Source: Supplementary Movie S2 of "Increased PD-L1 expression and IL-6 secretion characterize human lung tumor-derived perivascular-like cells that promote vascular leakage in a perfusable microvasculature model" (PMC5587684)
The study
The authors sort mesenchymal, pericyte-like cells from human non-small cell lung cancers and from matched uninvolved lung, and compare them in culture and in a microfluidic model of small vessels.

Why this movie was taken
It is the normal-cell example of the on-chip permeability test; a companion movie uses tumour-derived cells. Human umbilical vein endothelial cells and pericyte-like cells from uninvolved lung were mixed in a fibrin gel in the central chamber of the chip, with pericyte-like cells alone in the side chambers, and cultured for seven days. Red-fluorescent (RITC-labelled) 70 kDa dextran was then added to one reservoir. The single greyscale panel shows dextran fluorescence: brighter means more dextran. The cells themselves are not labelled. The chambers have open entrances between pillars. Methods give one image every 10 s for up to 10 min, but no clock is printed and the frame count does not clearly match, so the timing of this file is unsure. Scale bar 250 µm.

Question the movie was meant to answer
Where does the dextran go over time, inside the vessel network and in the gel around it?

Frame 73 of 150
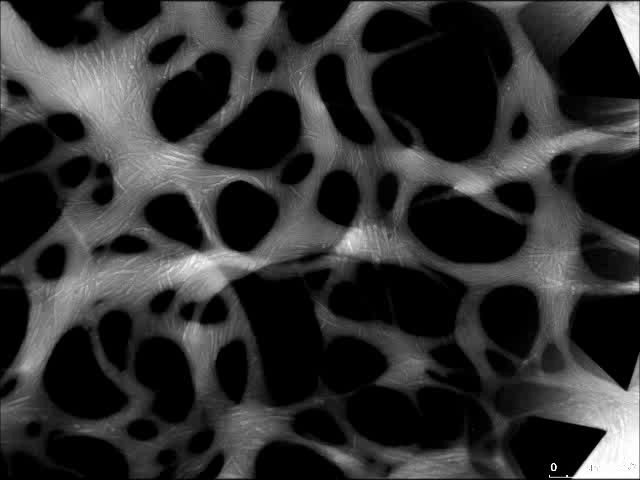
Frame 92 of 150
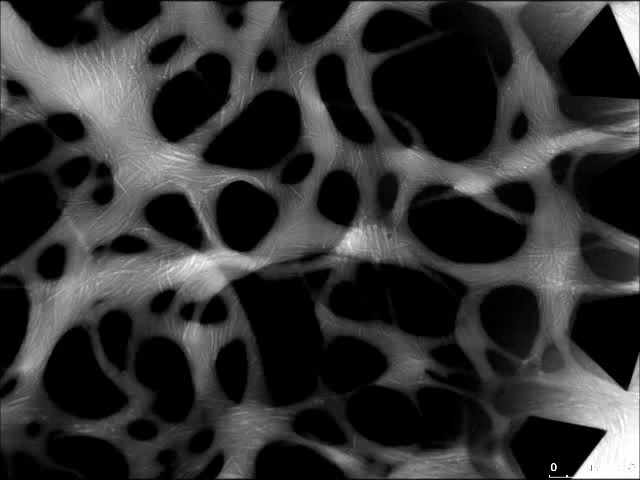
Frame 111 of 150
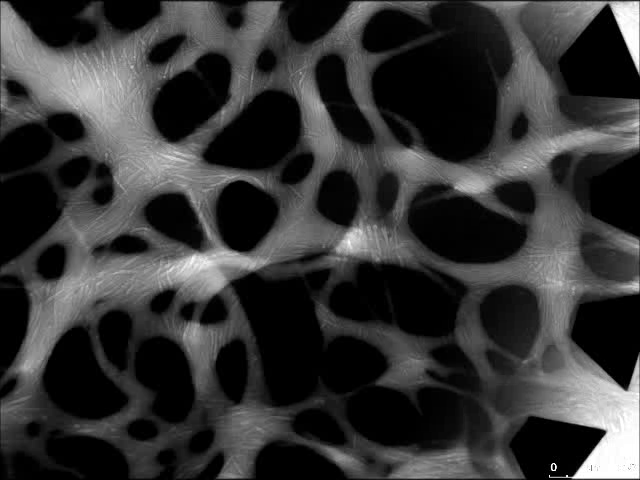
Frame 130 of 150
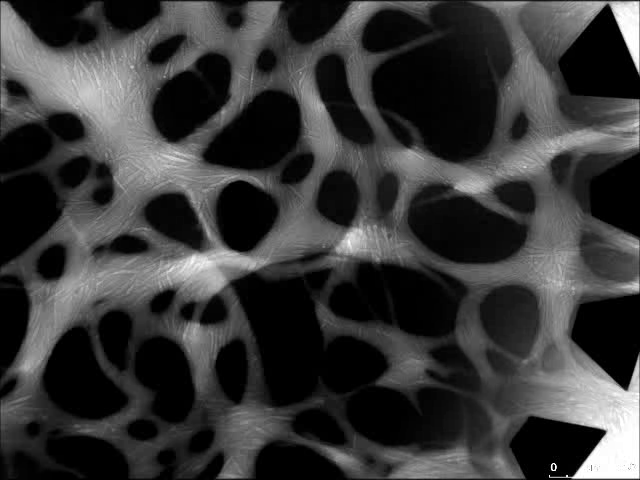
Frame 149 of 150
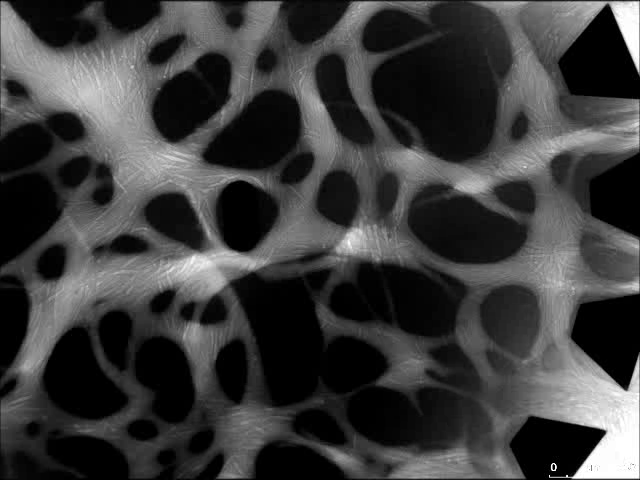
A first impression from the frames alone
Late greying of distant islands stops across the middle of the field and may be partly a mosaic effect, though black pillars argue for real tracer. Seen: upper islands, even far left, lift off black late, while lower-left islands stay black. A horizontal line and brightness step cross lumens at mid-height, suggesting stitched image tiles. Inference: different tile offsets or clipping could create the upper/lower contrast. Against simple glare, the pillars beside the brightest compartment stay black, and they act as tracer-free controls. If the contrast is real, wall leakage differs regionally within one network made from the same cells.

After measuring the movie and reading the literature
Dye leakage differs by region within one network
In this one lab-grown vessel network, dye slowly built up in the gel of nearly all upper compartments but almost none of the lower ones; this is real dye rather than a picture-stitching or glare artefact, but its cause, uneven supply and pressure or uneven vessel walls, was not tested.

What could not be tested comes first: no pressure, flow or cell label exists in these files, so the cause of the pattern is inferred. The pattern itself is secure.

In this normal-cell chip, dextran collects in the gel of the upper field and hardly at all below. By the end 21 of 23 upper islands have risen by at least 5 grey levels, against 1 of 15 lower islands; the middle band is mixed, 2 of 6. One upper-left island stays black and one lower-left corner island greys.

The first reader feared a mosaic effect. It fails. Pixels already above black rise about 12 levels in the upper left and 0-3 in the lower left, so clipping does not create the difference, though it does make the onset look later. The gain fades gradually down the image, with no step at the faint line near row 288 (5.1 above, 4.5 below). Glare fails too: a lower block nearer the bright right side gains less than a far upper one, and a chip post inside an upper island stays at zero while the gel beside it greys. The post is clipped at black, so it supports but does not prove this alone.

Movie 3 repeats the left-side contrast: 18 of 20 upper-left blocks gain, 4 of 16 lower-left.

Why upper? Its vessels fill in the first image with dye, the lower left about a minute later, and gain falls with arrival (rho -0.81). Dye was loaded in one reservoir after all were emptied, so an upstream, better-driven upper half is the simplest reading. I give it about even odds, because the evidence is mixed. Once position is held, arrival explains little (-0.26) and height more (-0.50); in Movie 3 arrival points the other way (+0.33); a large lower island beside early-filled vessels stays black. A minute's delay is short, a nine-fold gap remains after dividing by lumen brightness, and the late, accelerating rise is not what a steady wall leak gives. Regional wall tightness, about one in four, and a front from outside the view remain open.

The paper reports chip-level permeability; Fig 5D displays the pattern without comment in the passages read. Fig S9 shows patchy alphaSMA in sister chips, not registered to this one. The nearest other work models pressure-shaped leakage, and one pressure-controlled device reported uniform transmural flow.

For these two chips, one field each, permeability from a few chosen segments would depend on where they lie. Reversing the loaded reservoir, with staining of the same chip, would separate pressure from wall properties.

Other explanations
1. Tile offset or black clipping: about 0.03. For: a short line at y 287/288. Against: unclipped pixels keep the contrast; no step at the line; other codec-block rows show larger steps; Methods describe timed imaging on a DMI 4000 and no tiling in the passage read.
2. Scattered light from the bright right side: about 0.02. Against: wrong distance order; black post within a greying hole, with the clipping caveat.
3. Tracer front through the gel: explains the right-hand islands, which grey first with a gradient, and most of Movie 3. For the far upper left about 0.15: onset is near frames 78-96 across x 0-420, not a sweep from the right, and diffusion of 0.2-0.3 mm in 10 min is too short for >1 mm (established knowledge, approximate). A front from the unseen top edge or from above the plane is not excluded; gain does not fall steadily from the top (6.5 at (80,0), 12.3 at (80,80)).
4. Regional difference in wall permeability (the first reader's reading): about 0.25. For: a nine-fold gap after dividing by lumen brightness, and weak arrival effect once position is held. Against: nothing decisive; no cell label exists in the movie to test it.
5. Island size: small islands grey somewhat more (rho -0.30, p 0.046), as expected from more rim per area, but small lower islands stay black too, so it is a modifier (remaining probability about 0.05 with unlisted causes).

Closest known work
Nearest: PMC5587684 (source, opened): same chip; chip-level permeability only; the pattern is visible in Fig 5D but not discussed.
PMC6208892 (opened): same kind of chip and assay with lung fibroblasts; five regions per chip; no leakage seen in untreated networks over a 1-min figure; regional differences not raised in passages read.
PMC12821219 (opened): model of flow in self-assembled networks and interstitium; wall permeability redistributes pressure and extraluminal flow. Same principle, no regional dye map.
PMC11234398 (opened): pressure drives transmural flow, reported there as spatially uniform, unlike here.
PMC3131402 (search abstract only): permeability of pericyte-covered engineered capillaries.
Left as new: only the measured, artefact-checked regional contrast in this movie, with its partial repeat in Movie 3.

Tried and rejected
Tile seam; clipping as sole cause; glare; proportional lamp or lumen brightening; front sweeping from the right over the whole upper field. Filling order as a sufficient cause: weakened by partial correlation here (-0.26) and opposite sign in Movie 3 (+0.33), so its probability was lowered and it was removed from the title. Lower-left averages of 4.5-5.0 in a check were vessel-edge pixels; replaced by strict islands in a check. Row/column seam detectors mainly found 8/16-pixel codec edges.

